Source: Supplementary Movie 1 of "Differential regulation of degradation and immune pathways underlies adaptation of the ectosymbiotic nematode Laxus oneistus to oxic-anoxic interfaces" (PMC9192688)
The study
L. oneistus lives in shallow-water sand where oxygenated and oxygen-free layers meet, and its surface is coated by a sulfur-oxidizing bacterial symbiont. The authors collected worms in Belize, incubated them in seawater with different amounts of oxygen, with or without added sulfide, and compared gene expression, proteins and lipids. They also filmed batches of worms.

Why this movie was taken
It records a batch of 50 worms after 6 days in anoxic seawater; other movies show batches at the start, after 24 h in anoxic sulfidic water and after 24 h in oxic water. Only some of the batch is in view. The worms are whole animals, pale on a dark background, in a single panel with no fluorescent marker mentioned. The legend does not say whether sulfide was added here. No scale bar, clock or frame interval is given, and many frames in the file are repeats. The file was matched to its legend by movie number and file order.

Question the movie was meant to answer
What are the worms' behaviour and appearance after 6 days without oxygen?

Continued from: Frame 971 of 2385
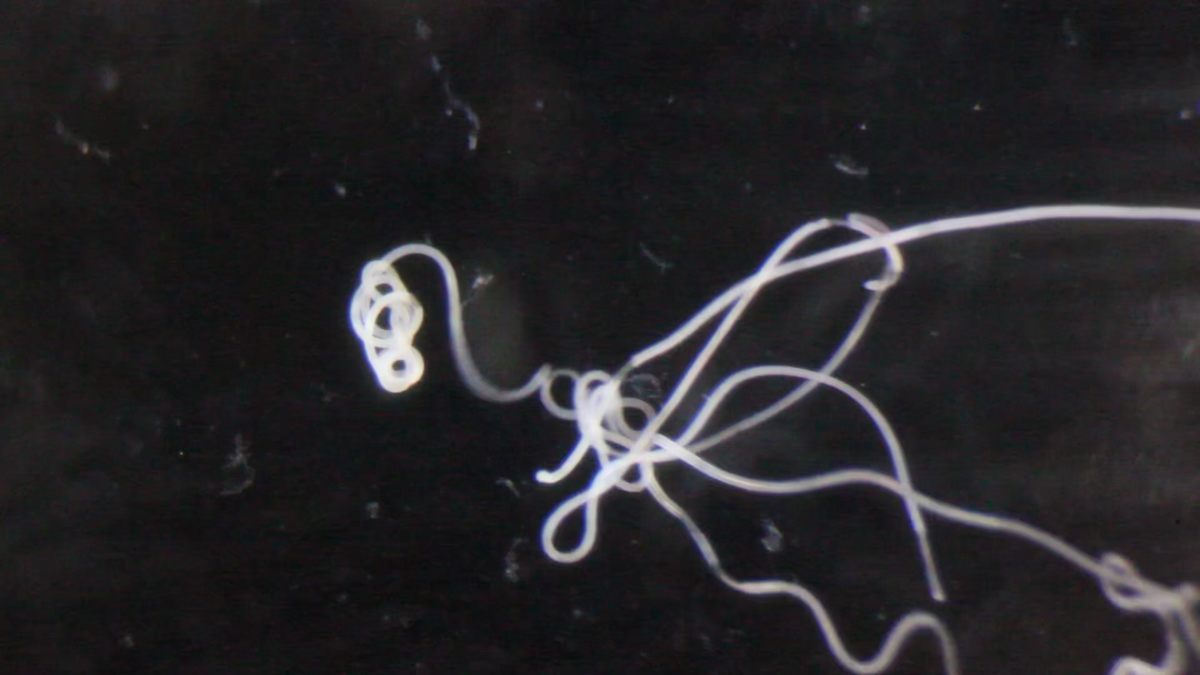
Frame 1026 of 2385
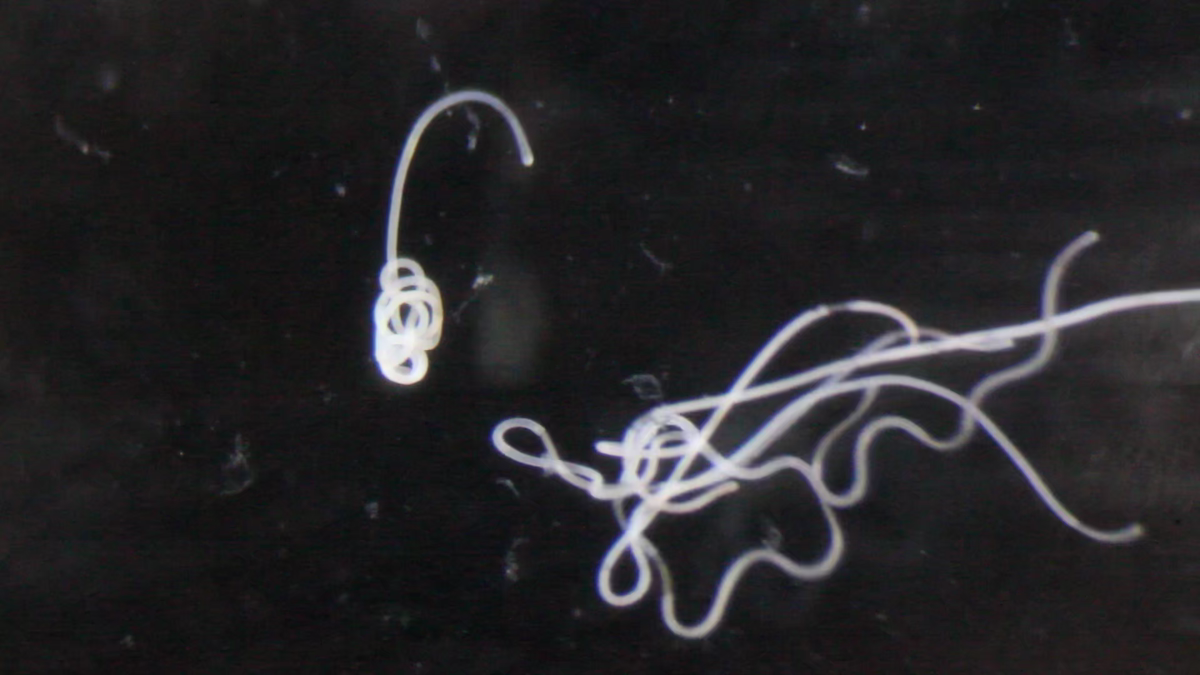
The worms break both of their recent contacts, so these look like brief encounters, not lasting attachments. The isolated worm pulls its tip off the knot almost at once, swings it up and away, stretches it out of view, then brings it back in a hook. Its coil stays wound, so local motor control again moves one end while the rest is held. Touch followed by quick departure fits exploratory probing, but weakens the case for strong attraction.

The stretch that linked the knot to the looped body proves to have a free end: as that body leaves view, this end swings upward and the straight stretch buckles into waves. The trailing worm draws its end back in and also tightens its bends, probably through alternating contraction, though crowding could help. The knot's core first flattens, then reopens into loops.

The raised hook holds its broad arch, and its dark band stays in place, as do breaks on the trailing worm, again favouring body-fixed features, perhaps coat gaps.

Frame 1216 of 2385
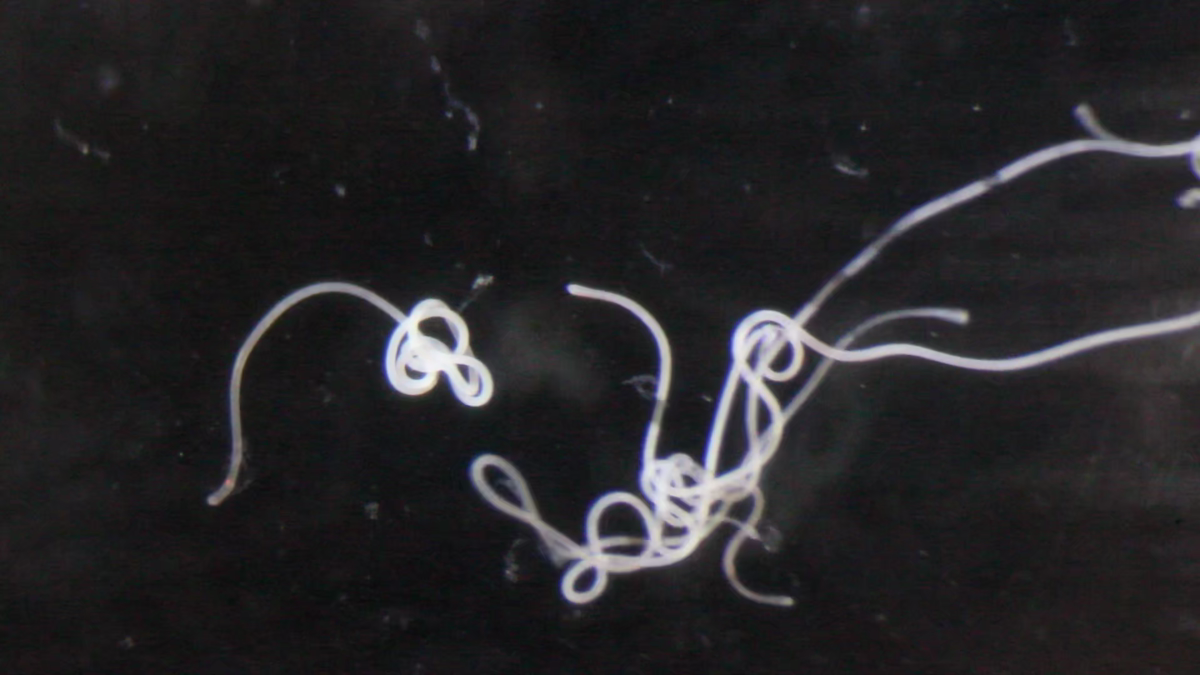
The worms keep swapping between gathering and reaching, but the record of this interval is broken: the picture freezes partway through and then jumps to new postures, so an unknown stretch of activity is missing. Before the freeze, the isolated worm pulls its free end down into extra loops, then re-extends it in an S-bend and sweeps it away from the knot while its stack stays tight. After the jump the stack is already open into three broader loops and the free end is arched outward. The hold is therefore adjustable, but how it loosened was not recorded, so muscle release and mechanical unwinding cannot be separated. Reaching away gives no support for strong attraction.

The knot's worms briefly align, wind into compact rings, then open as stretches extend beyond view. The trailing worm shifts partly out of view as its broad waves disappear. The old raised hook does not relax: its tip curls round into a ring beside a neighbouring stretch, with the dark band still on its shoulder, so one-sided contraction or tone increases there. A ring in a similar place after the jump may be the same end.

An end that was curled within the knot before the freeze may be the one standing upright after it. Its dark break keeps about the same distance from the tip in the recorded frames that follow, further evidence for a body-fixed feature, possibly a coat gap.

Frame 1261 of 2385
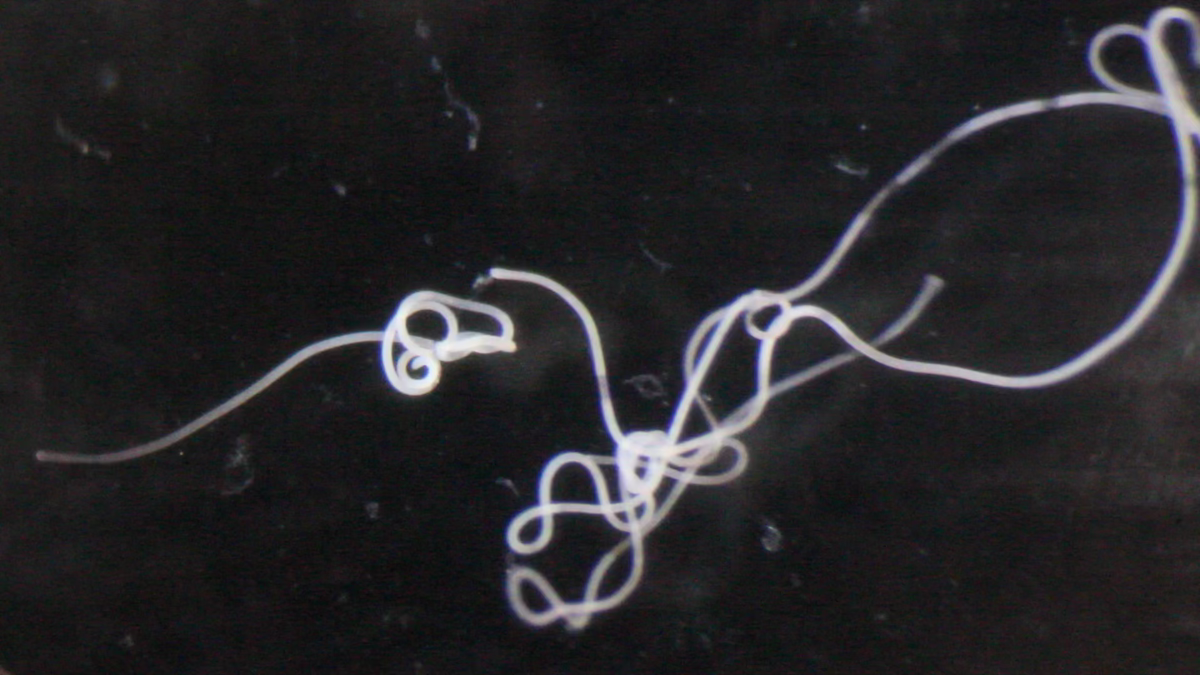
The worms are mostly unwinding and reaching, so they can still extend long stretches of body in a controlled way about halfway through this recording. The isolated worm straightens its arched free stretch and pushes it further from the knot while its coil holds. Only late do the coil's loops spread, again showing that extension at one end does not require the other to relax at the same moment. An upright end leans from the knot toward this worm but does not clearly touch it, so the narrowing gap is weak evidence for attraction.

In the knot, a lower tip quickly withdraws, while the twisted loop swings down and opens without losing its crossing. On the far side, a long worm folds its free end back, then sweeps it up until it overlaps its neighbour, probably through strong one-sided contraction moving along the body.

Dark breaks persist on the upright end and the bowing long stretch, again favouring body-fixed features, perhaps coat gaps.

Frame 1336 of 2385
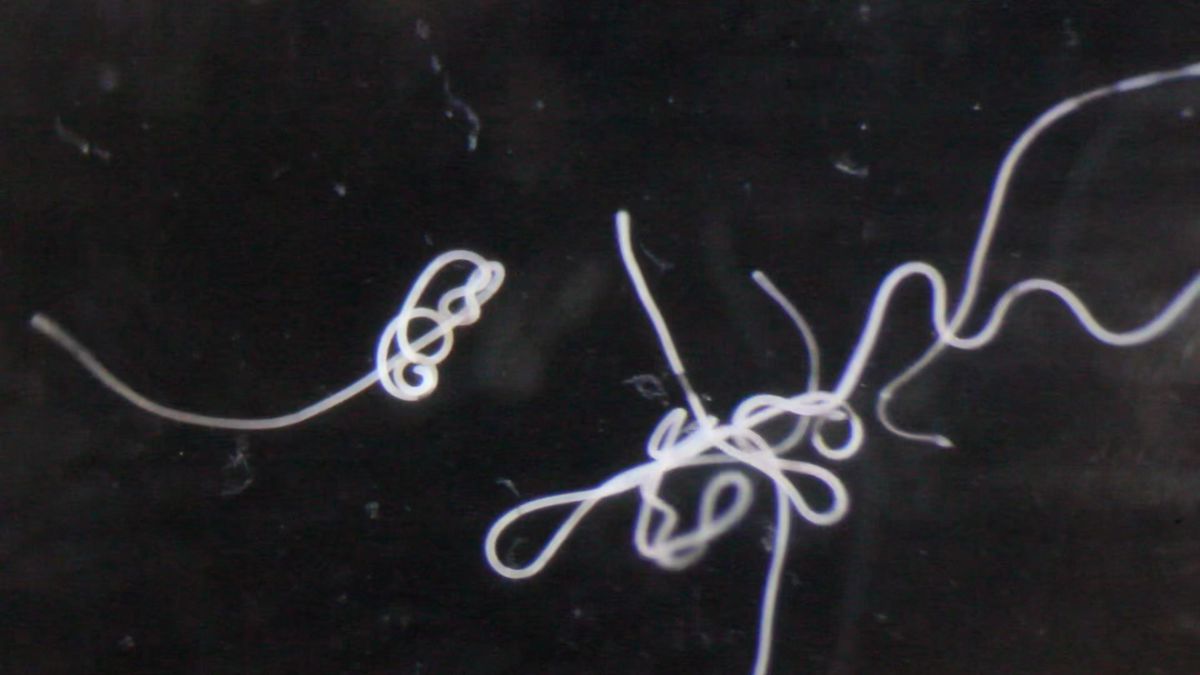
The worms alternate reaching with recoil, so their motor circuits can still reverse a bend rapidly after days without oxygen. The isolated worm curls its free end up, stretches it out, hooks it back and extends it again. Meanwhile its coil's outer loops draw out into a chain of smaller ones, yet the innermost ring stays wound, so the hold loosens only in part. As the coil's outer loop swells, it meets the tip of the knot's upright end, and the two overlap briefly before parting; the upright end later straightens and swings away. The coil moves into the nearly still tip, so this contact is weak evidence that either worm sought the other, and it may be only an overlap in depth.

Within the knot, loops fold into a tight bundle as one tip slides out below and quickly leaves view. The bundle reopens only late, while the lower twisted loop widens but keeps its crossing. The long stretches on the far side first straighten, then one abruptly forms several waves, probably through alternating contraction, although slack as the knot shifts could also buckle it.

A slender grey end with a small brighter tip emerges near them, and its body thickens and brightens further back. That fits a head with its bare anterior zone. Dark breaks persist on the upright end and a long stretch despite these changes, consistent with body-fixed features.

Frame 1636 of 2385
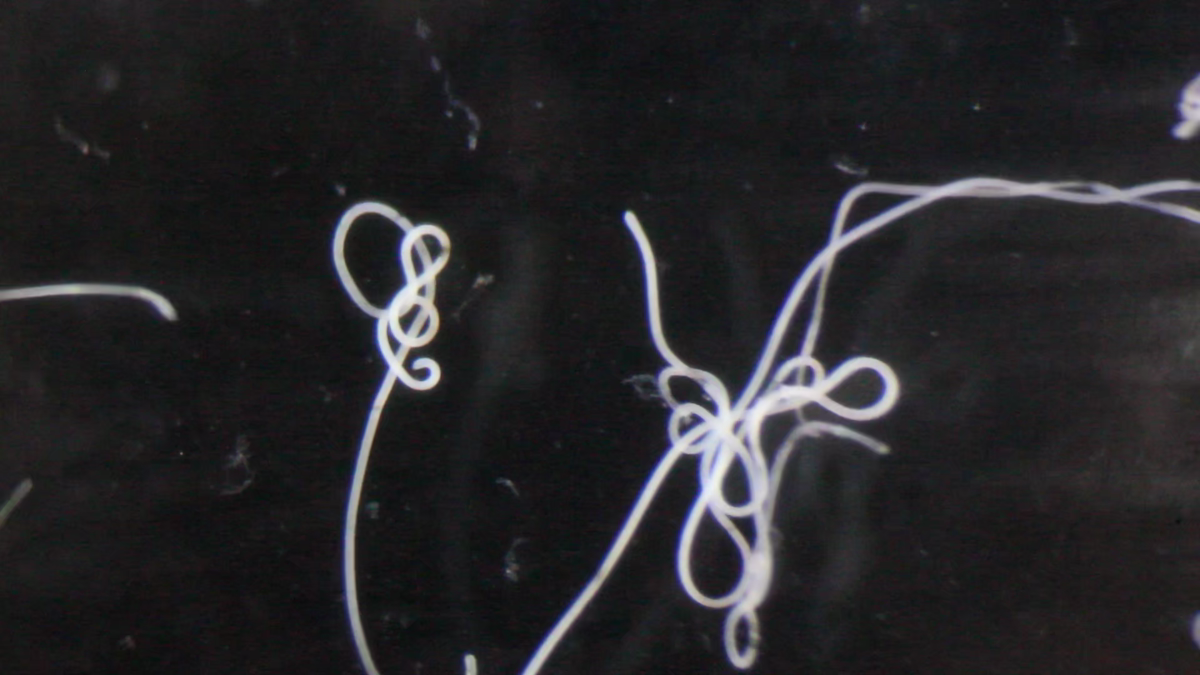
The worms again gather, then reach, so their motor circuits keep driving varied postures without oxygen. The knot's upright end folds over its neighbours while bodies around it wind into compact rings, then rises again as the rings open. A hidden free end slides out of the knot, sweeps sideways, then extends as a long stretch out of view. It passes across the twisted loop beside it, which keeps its crossing throughout and only broadens and swings toward the knot, so one body extends while a neighbouring loop holds. The wavy chain below gathers up into a small clump with one narrow loop, through renewed bending or twisting of its two strands.

The isolated worm sweeps its free stretch down and out of view while its coil's outer loop widens into a broad ring. A small hook persists at the base, so release remains regional. Other ends, probably of different worms, appear nearby without touching it.

On the far side, two long stretches cross, part and finally run side by side, overlapping repeatedly; contact-following or shared constraint by the knot could align them. The upright end's dark break stays near its hinge through folding and rising, supporting a body-fixed feature, though not proving symbiont loss.

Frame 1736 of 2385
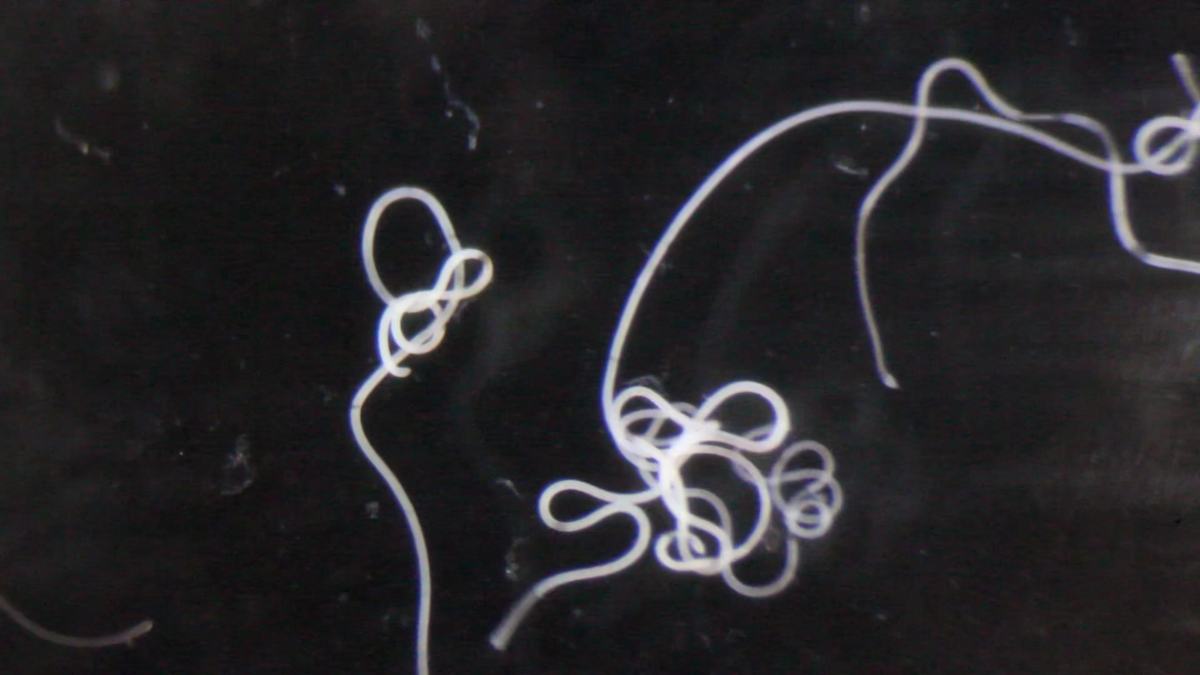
The worms pull several long reaches back into bends and coils, so they can still withdraw as well as explore without oxygen. Of the two stretches running side by side, one proves to end in a free tip at the knot. It slips clear late, then swings away as waves form farther along its body. That worm was therefore not trapped there, and its alignment was temporary, which weakens the idea that the knot constrained both stretches.

The long lower stretch also draws its free end into view by folding into tight bends, while the upright end stays raised until late and then folds into the cluster. A greyer worm extends its tip, then winds into a stack of small rings, probably by one-sided contraction repeated along its length. Its greyness could be focus or a thinner coat.

The isolated worm hooks its free end up, sweeps it toward the knot without touching, and straightens it out of view. Its coil's broad ring holds, but the basal hook mostly uncurls, so release is again regional.

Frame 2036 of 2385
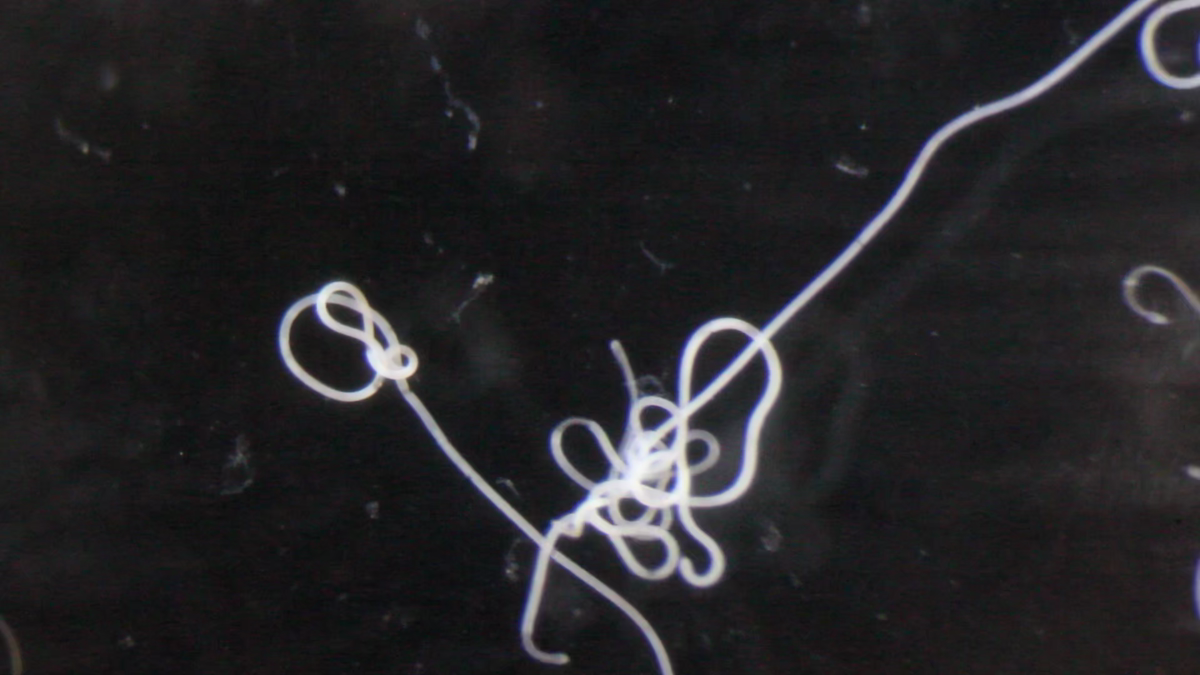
The worms renew contact by reaching with free ends from both sides, so their motor circuits can still extend, redirect and withdraw the body without oxygen. One knot worm arches its lower end up toward the isolated worm and pulls it back as the knot tightens. The isolated worm sweeps its tip away from the knot, then hooks it back up until it overlaps the knot's edge, runs beneath the loops and straightens clear again. Just after this, a free end leaves the knot and reaches the isolated worm's free stretch, withdraws, and crosses it again. A greyer end then probes toward that worm's coil without clear contact and leaves this position, while another hangs across its free stretch. Several reaching tips are greyish, which fits naturally bare anterior ends doing the searching, though focus could also dim them. Reaching in both directions strengthens the case for exploration of neighbours, but crossing at different depths and chance remain possible.

The isolated worm's broad ring persists through all this and a small basal ring re-forms, so the loosening I noted was reversible.

The knot's long stretch straightens, while the worm it crossed buckles its tip back and withdraws from view, confirming that their alignment was temporary. That worm's slender grey end thickens abruptly behind a small brighter tip, again as expected of a bare head.

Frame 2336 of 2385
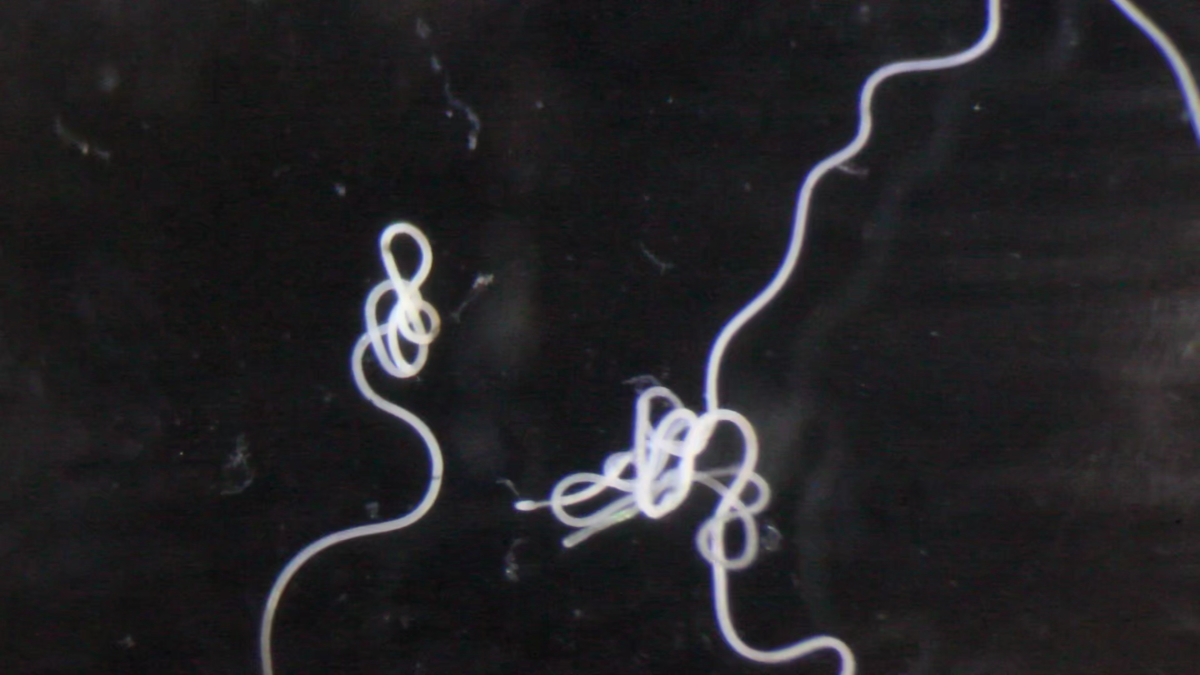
The worms can still wind up and unwind a large part of the body in this interval, so their muscles and motor circuits remain versatile. The isolated worm leaves its crossing with the knot and swings its free stretch beneath its own coil. It gathers that stretch into loops while its long-held broad ring collapses into a compact stack, then sends the stretch out again in an S-bend, so even persistent tone or interlocking is reversible. As it swings out, the stretch's outer part dims and blurs slightly; greyness alone is therefore poor evidence of coat loss, and apparent crossings may not be contacts.

The knot sends two tips toward this worm as it bows to within about a body width of them, without clear contact, and one withdraws. The other has a slender grey neck behind a brighter tip, with an abrupt step to thicker, whiter body. This is most probably a head: the species' coat starts at a sharp border behind a bare anterior zone [PMC3294214]. The brighter tip may be the muscular swelling of the pharynx known in this species [PMC11410900]. Several ends in this batch share this build, so it need not reflect symbiont loss. Meanwhile the long stretch alternates between waves and straightening.

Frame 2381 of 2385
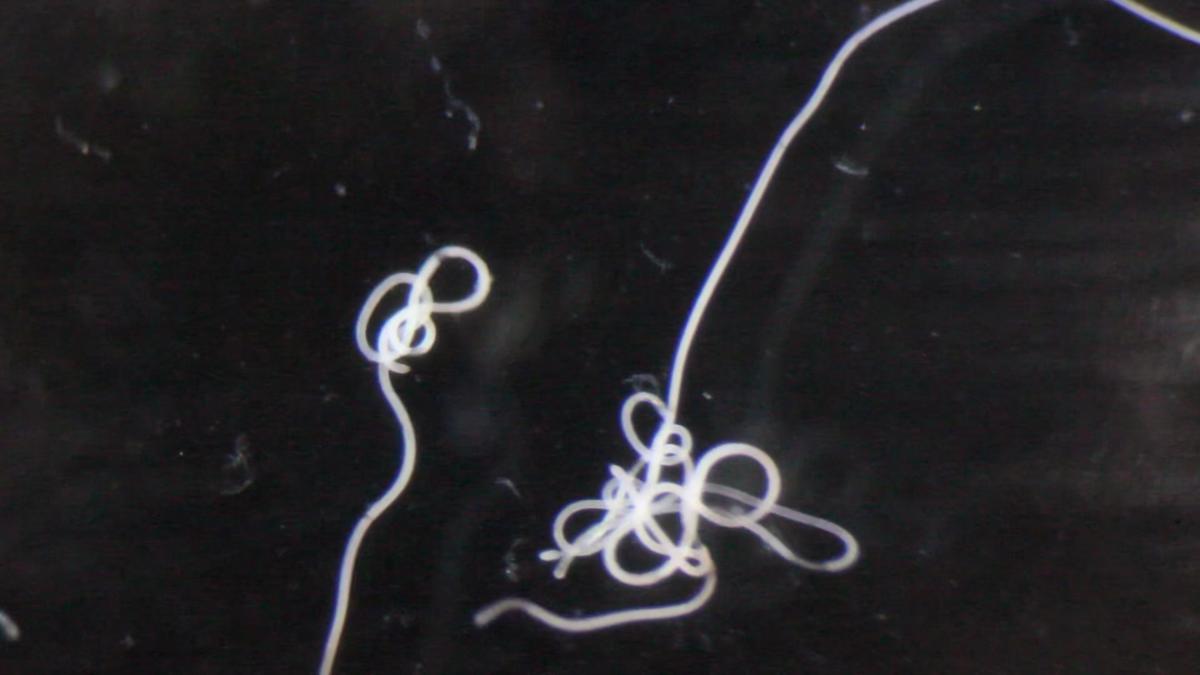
The worms are still bending, withdrawing and sweeping as the recording ends, so after six days of anoxia their neuromuscular system shows no visible failure. One knot worm draws its lower stretch up into S-bends, then swings the free end into view beneath the knot, probably by alternating contraction. A blunt end flicks up and returns beside the slender-necked tip, while the long far stretch smooths from waves into an arc and the knot's twisted loop opens. The isolated worm straightens its free stretch as its upper coil loop widens, again a regional release, without touching the knot.

The slender neck behind its brighter tip persists, as expected of a bare anterior end rather than defocus or recent coat loss. Most surfaces remain bright, consistent with a largely retained symbiont coat, but brightness cannot show whether the bacteria are alive or still hold sulfur. Less worm is in view than at the start, mainly because animals have left the field. Without a timescale, slowing relative to other conditions cannot be judged.

